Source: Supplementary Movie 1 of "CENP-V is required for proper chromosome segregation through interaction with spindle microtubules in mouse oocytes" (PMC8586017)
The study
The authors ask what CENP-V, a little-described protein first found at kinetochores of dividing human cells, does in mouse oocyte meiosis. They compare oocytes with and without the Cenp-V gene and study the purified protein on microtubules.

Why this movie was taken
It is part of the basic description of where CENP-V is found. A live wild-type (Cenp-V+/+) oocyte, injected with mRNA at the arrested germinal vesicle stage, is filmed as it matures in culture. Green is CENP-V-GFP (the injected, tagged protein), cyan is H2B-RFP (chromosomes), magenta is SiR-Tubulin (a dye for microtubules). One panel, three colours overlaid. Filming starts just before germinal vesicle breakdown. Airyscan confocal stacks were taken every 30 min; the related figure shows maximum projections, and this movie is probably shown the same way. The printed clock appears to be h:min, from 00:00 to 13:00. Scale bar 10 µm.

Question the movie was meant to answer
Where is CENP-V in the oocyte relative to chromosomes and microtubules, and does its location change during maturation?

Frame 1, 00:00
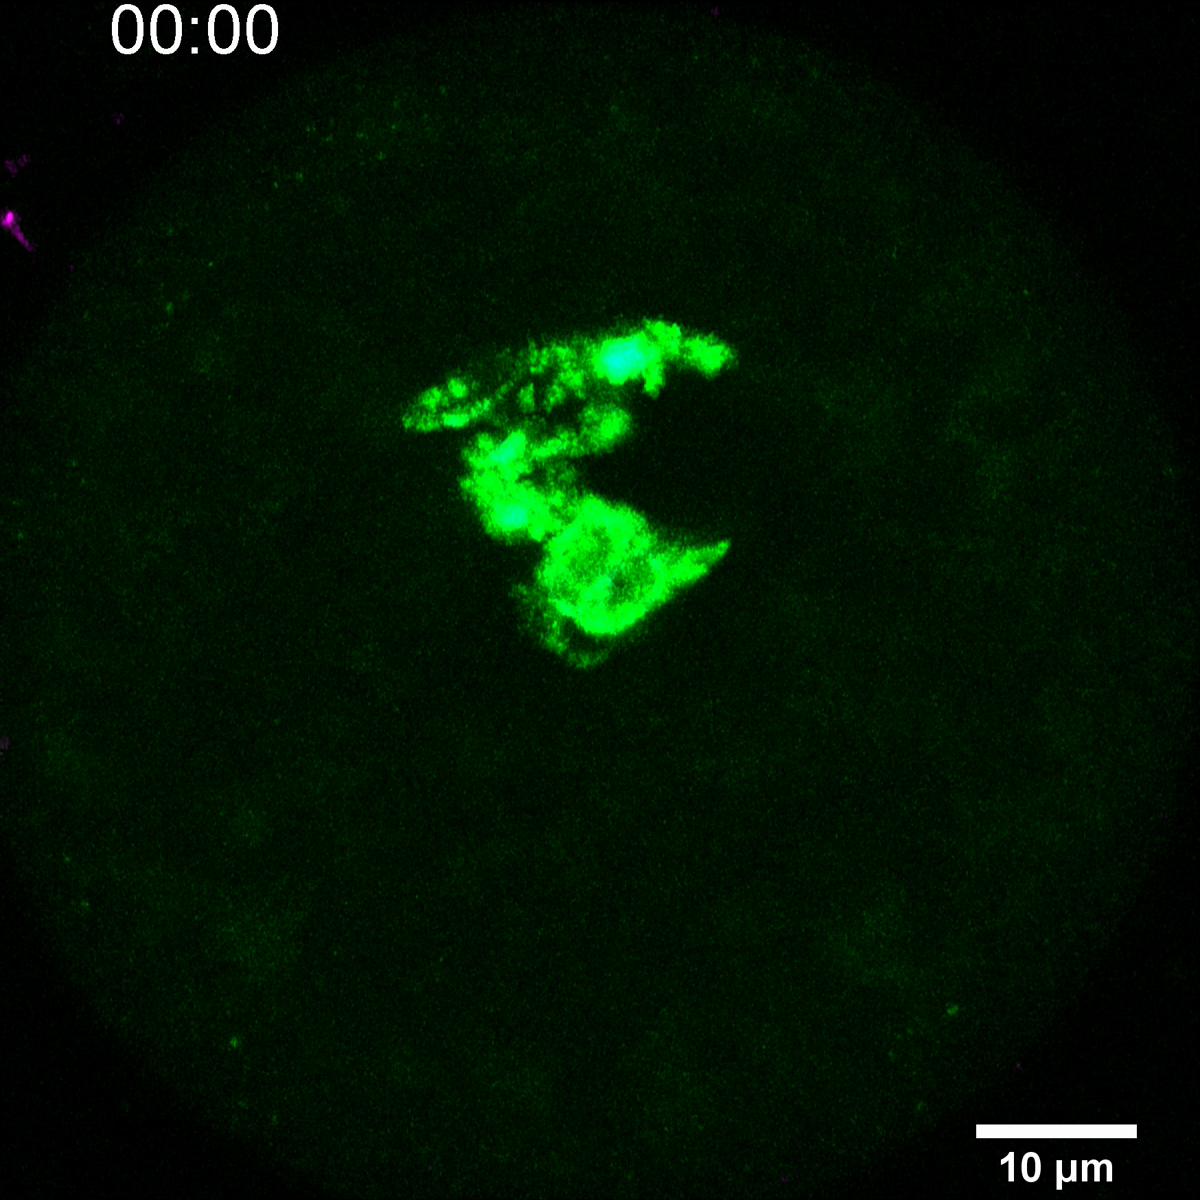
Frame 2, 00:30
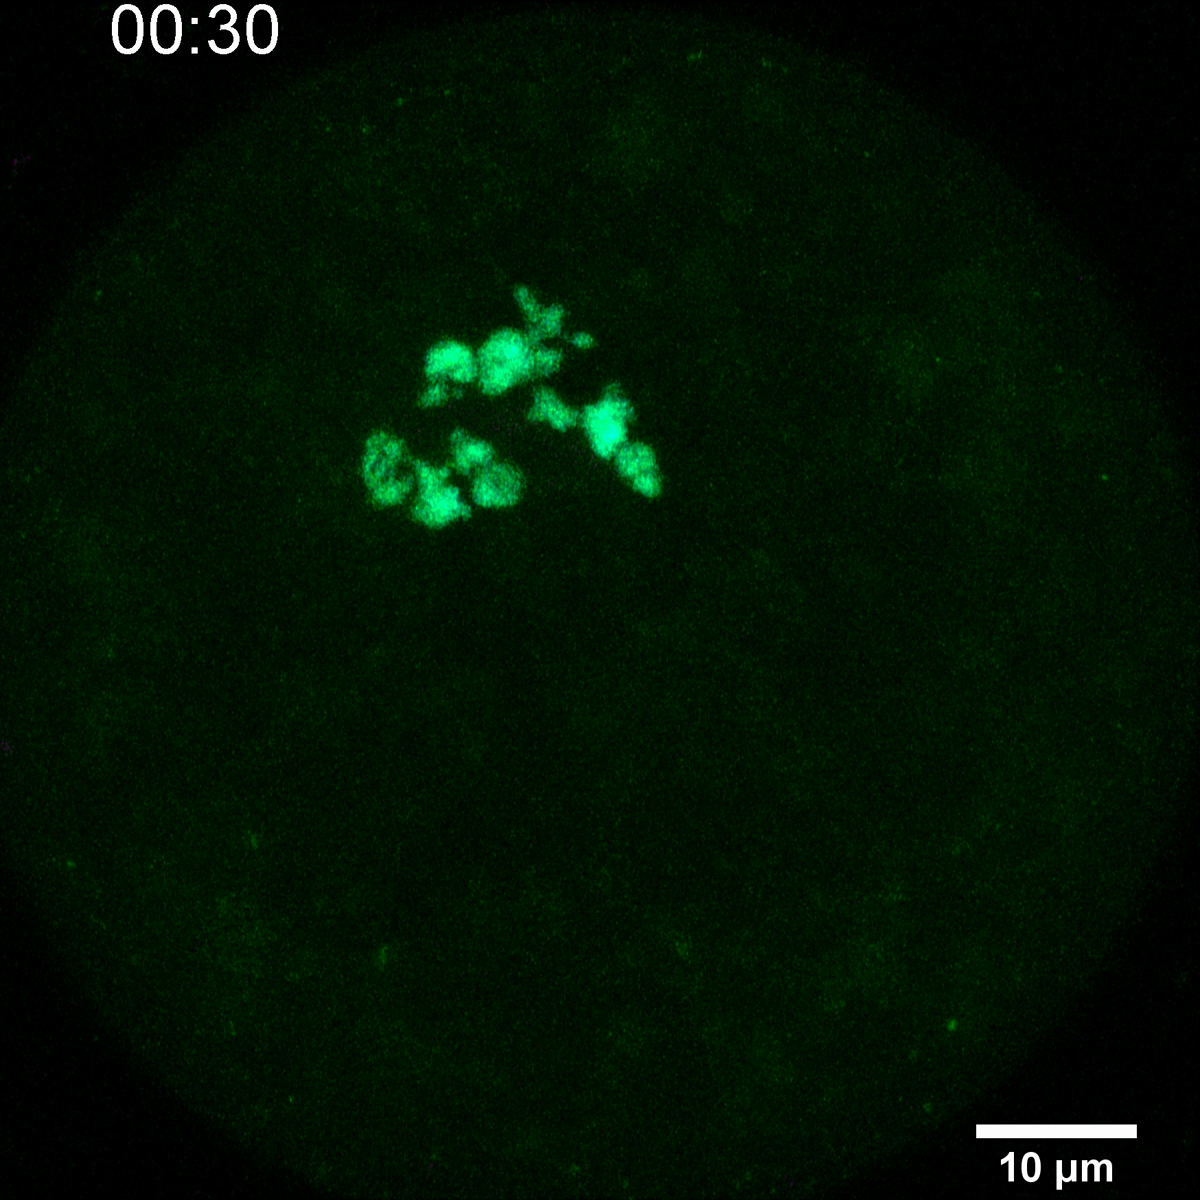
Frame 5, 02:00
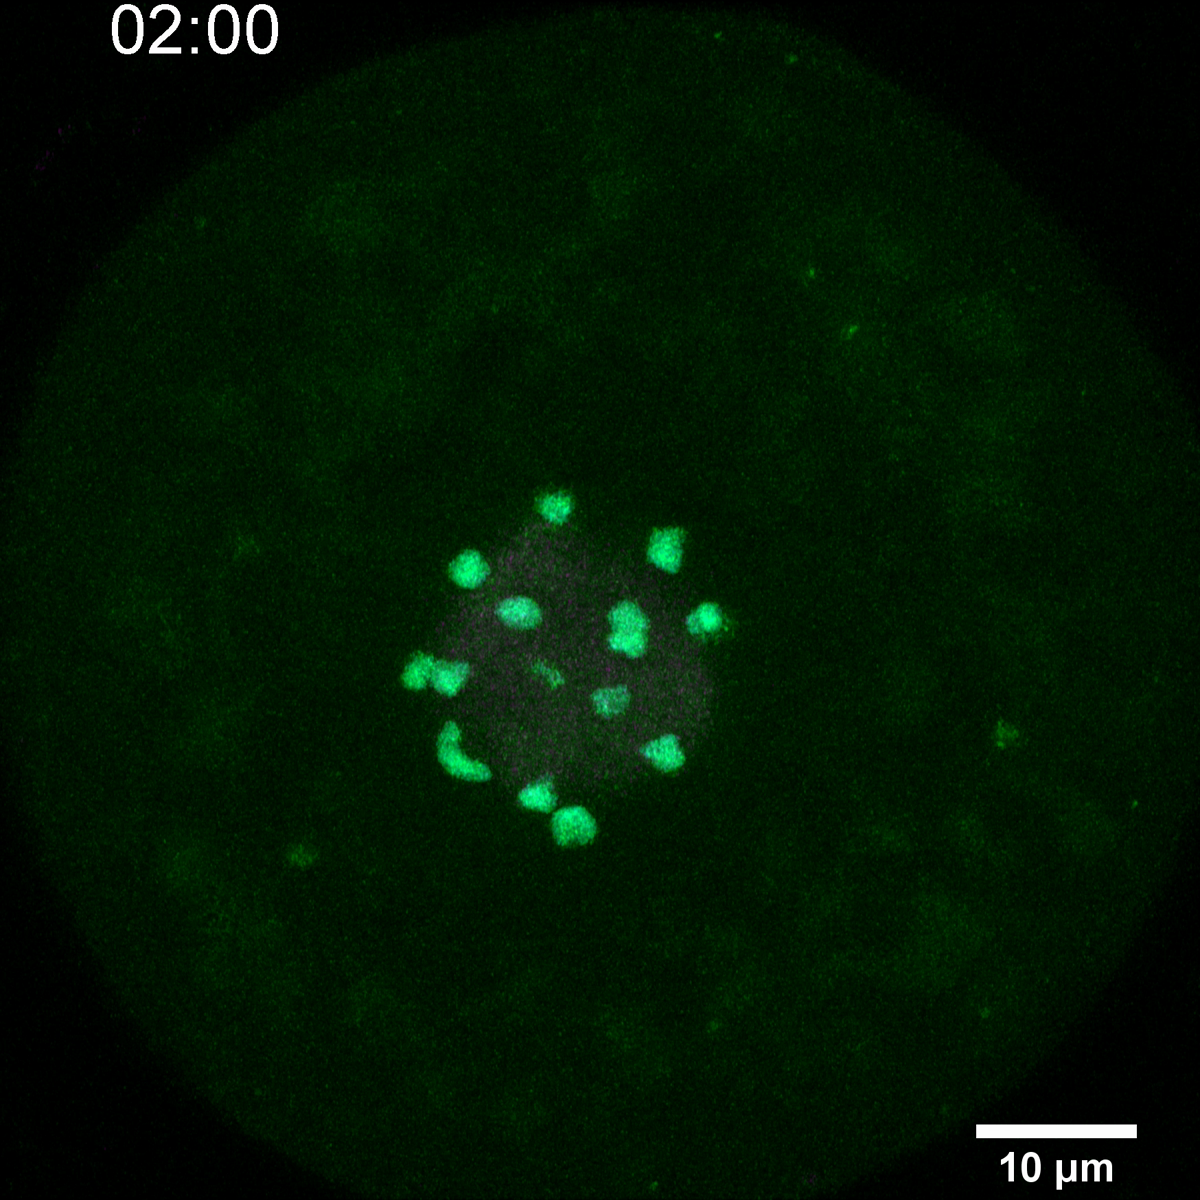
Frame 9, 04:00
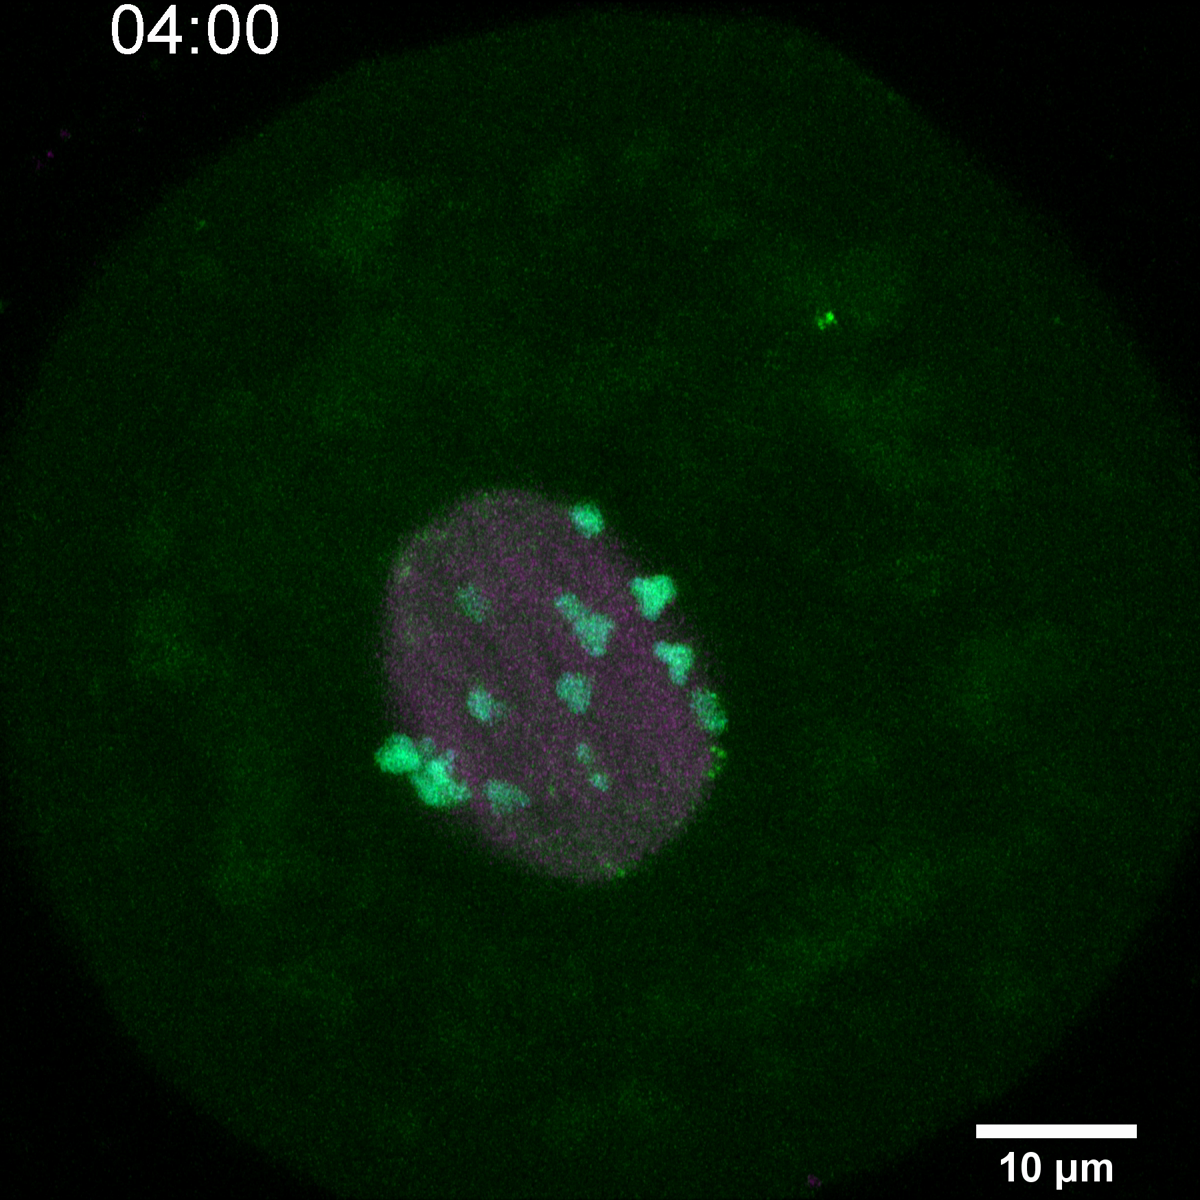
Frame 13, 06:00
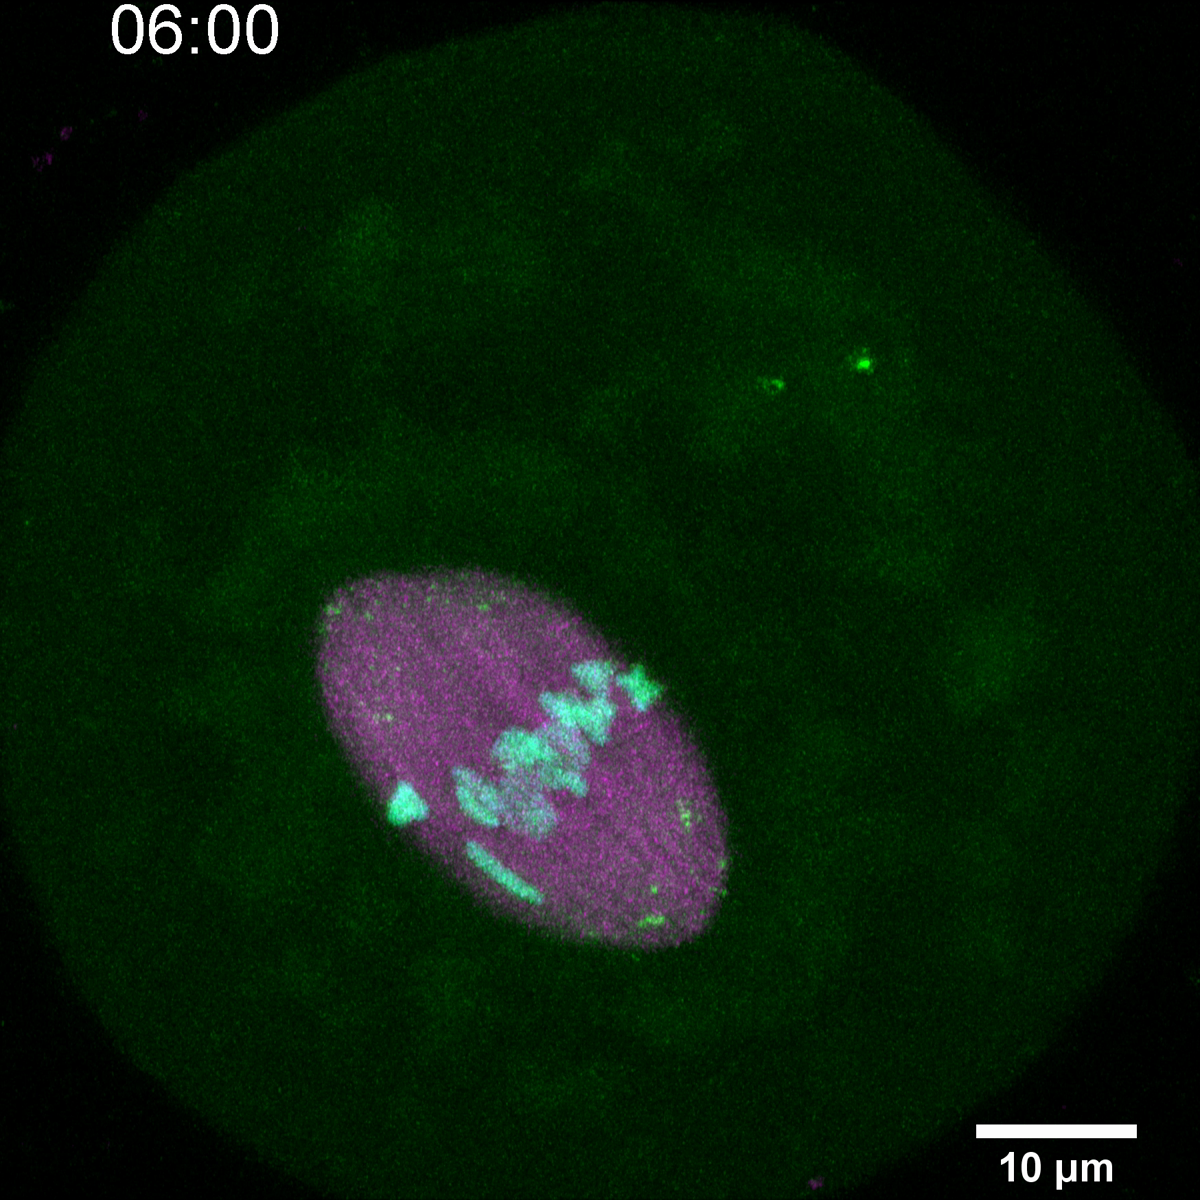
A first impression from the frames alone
Most chromatin CENP-V-GFP is lost within one 30 min interval as chromosomes condense. Seen: the chromatin territory is bright enough to clip at 00:00 and at least fourfold weaker at 00:30, while H2B strengthens. The remainder then keeps a steady ratio to H2B, which suggests two pools, one labile and one stable. Inference: mitotic-type phosphorylation, local degradation or loss of a nuclear partner may release the labile pool. The cytoplasm brightens little, but dilution into a very large volume could hide the released protein, so release and degradation are not separated.

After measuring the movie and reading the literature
CENP-V glow around oocyte chromatin drops at breakdown
In one of two filmed mouse egg cells, at least three quarters of the tagged CENP-V signal over the nuclear chromatin region disappeared within 30 minutes, around nuclear breakdown, leaving a weaker coat on the condensed chromosomes; the other, much fainter and lacking its own CENP-V gene, showed no comparable drop.

The drop was seen in one of two filmed oocytes, in one 30 min step; the decisive tests (unclipped volume imaging, FRAP, proteasome block, uninjected germinal-vesicle oocytes) cannot be run from these files. The second oocyte speaks against generality: in the knockout rescue movie green over the chromatin dips by only about a quarter at very low signal and then rises. Supplementary Fig. 2c also shows chromosomal GFP rising, but it begins at breakdown.

Before a mouse oocyte divides, its chromatin sits loosely in a large nucleus, the germinal vesicle. In the first frame a bright CENP-V-GFP field covers that region; half an hour later only condensing chromosomes carry a weaker coat. Summed GFP excess falls from 7.50 to 1.88 million units, a lower bound because about 30% of green pixels are clipped, while H2B doubles. Background is flat and cytoplasm rises slightly, so gain change and bleaching are poor explanations. Pixels matched for H2B, away from edges, also fall, from at least 213-223 to 83-86.

Two details limit the claim. Only 34 of 195 um2 of green territory is bright in H2B, and about a third of the clipped green lies where H2B is almost absent, so part of it may sit beside chromatin. In the densest H2B spots green is clipped and no loss can be shown. Nor does the dim cytoplasm indicate degradation: dilution through the cell should add under one unit.

Afterwards GFP/H2B stays near 1.05-1.2 for about five hours, then climbs as the spindle overlays the chromosomes. That fits a stable fraction, but also equilibrium exchange or some bleed-through. Two pools are not established.

The best account, for this oocyte, is release at or near breakdown; cause and timing relative to the envelope are untested. It has precedent: most interphase chromatin proteins drop sharply at envelope breakdown in chicken cells, and FKBP25 moves from nucleus to cytoplasm and spindle in mouse oocytes. What is left as new is CENP-V itself and its residual coat, in one injected cell. High expression in that cell is the main rival.

The paper says CENP-V covers chromosomes at breakdown and expands to MTOCs and spindle; I found no mention or plot of the loss in the text, Figs 1-3 or Supplementary Fig. 2. The legend reports 10 cells, so the authors may already hold the footage that would settle it. Modest interest.

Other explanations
1. Overexpression or idiosyncrasy of this oocyte: excess tagged protein on a nuclear structure or chromatin (about 25% as the main cause; release may then still happen). For: 1 of 2 oocytes only; 35% of the clipped GFP excess lies where H2B is below 2 units. Against: Movie 4 expresses too poorly to be a fair negative. No GV-stage antibody image in the figures opened.

2. Local degradation at GVBD (about 10%). For: signal vanishes with no clear cytoplasmic jump. Against: dilution predicts a jump too small to see, and no general GFP fall follows. Not excluded.

3. Imaging artefact: bleaching, gain, frame-specific contrast, material out of stack (about 5%). Against: background and cytoplasm steady, H2B rising, matched interior pixels also lower. Structures beside chromatin could still have left the stack.

4. RFP bleed-through for the constant remainder (affects only the 'stable pool'). For: near-constant ratio; GFP-H2B slope about 0.45. Against: antibody shows chromosomal CENP-V in wild-type prometaphase and Fig. 2a, with only diffuse faint signal in the knockout.

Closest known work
PMC8823707 (opened), nearest in kind: most interphase chromatin proteins, including HP1alpha and transcription factors, stay on chromatin until nuclear envelope breakdown and then drop sharply. Same: kind and approximate time of event. Differs: chicken DT40 cells, proteomics; the returned passages do not name CENP-V.

PMC7859338 (opened), nearest in the same cell: FKBP25, which binds nucleic acid and microtubules, is nuclear in the mouse GV, then cytoplasmic and on the spindle; it cites that phosphorylation disrupts DNA binding. Differs: fixed antibody stain, no residual chromosomal coat described.

PMC4359306 (opened): C2H2 zinc-finger proteins leave mitotic chromatin after linker phosphorylation by TOPK; analogy only.
PMC11503394 (opened): review of GV envelope permeabilisation and GVBD.
PMC12580745 (opened): GATAD2B shows no specific localisation in GV, then spindle.
PMC4740751, PMC2556383 (search abstracts only): SUN1 and TPX2 in oocytes.

Left as new: only that the tagged protein CENP-V did this in one oocyte while keeping a weaker chromosomal coat. The original HeLa CENP-V paper was not read (my guessed id, a check, was unavailable), nor PMC5861405.

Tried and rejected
Rescaling or bleaching between frames 1 and 2: rejected from background and cytoplasm.
Edge blur explaining the matched-H2B difference: rejected by repeating on eroded interiors.
Soluble nucleoplasmic pool: not visible.
Missing cytoplasmic brightening as evidence for degradation: rejected by mass balance.
Drop in H2B-dense spots: untestable, clipped.
Repeat in Movie 4: no comparable drop. Sup. Fig. 2c starts too late.
GV-stage antibody image: not found in Figs 1-3 or Sup. Fig. 2.
Nine literature searches; three targeted CENP-V or its aliases, and none returned another oocyte report on CENP-V.

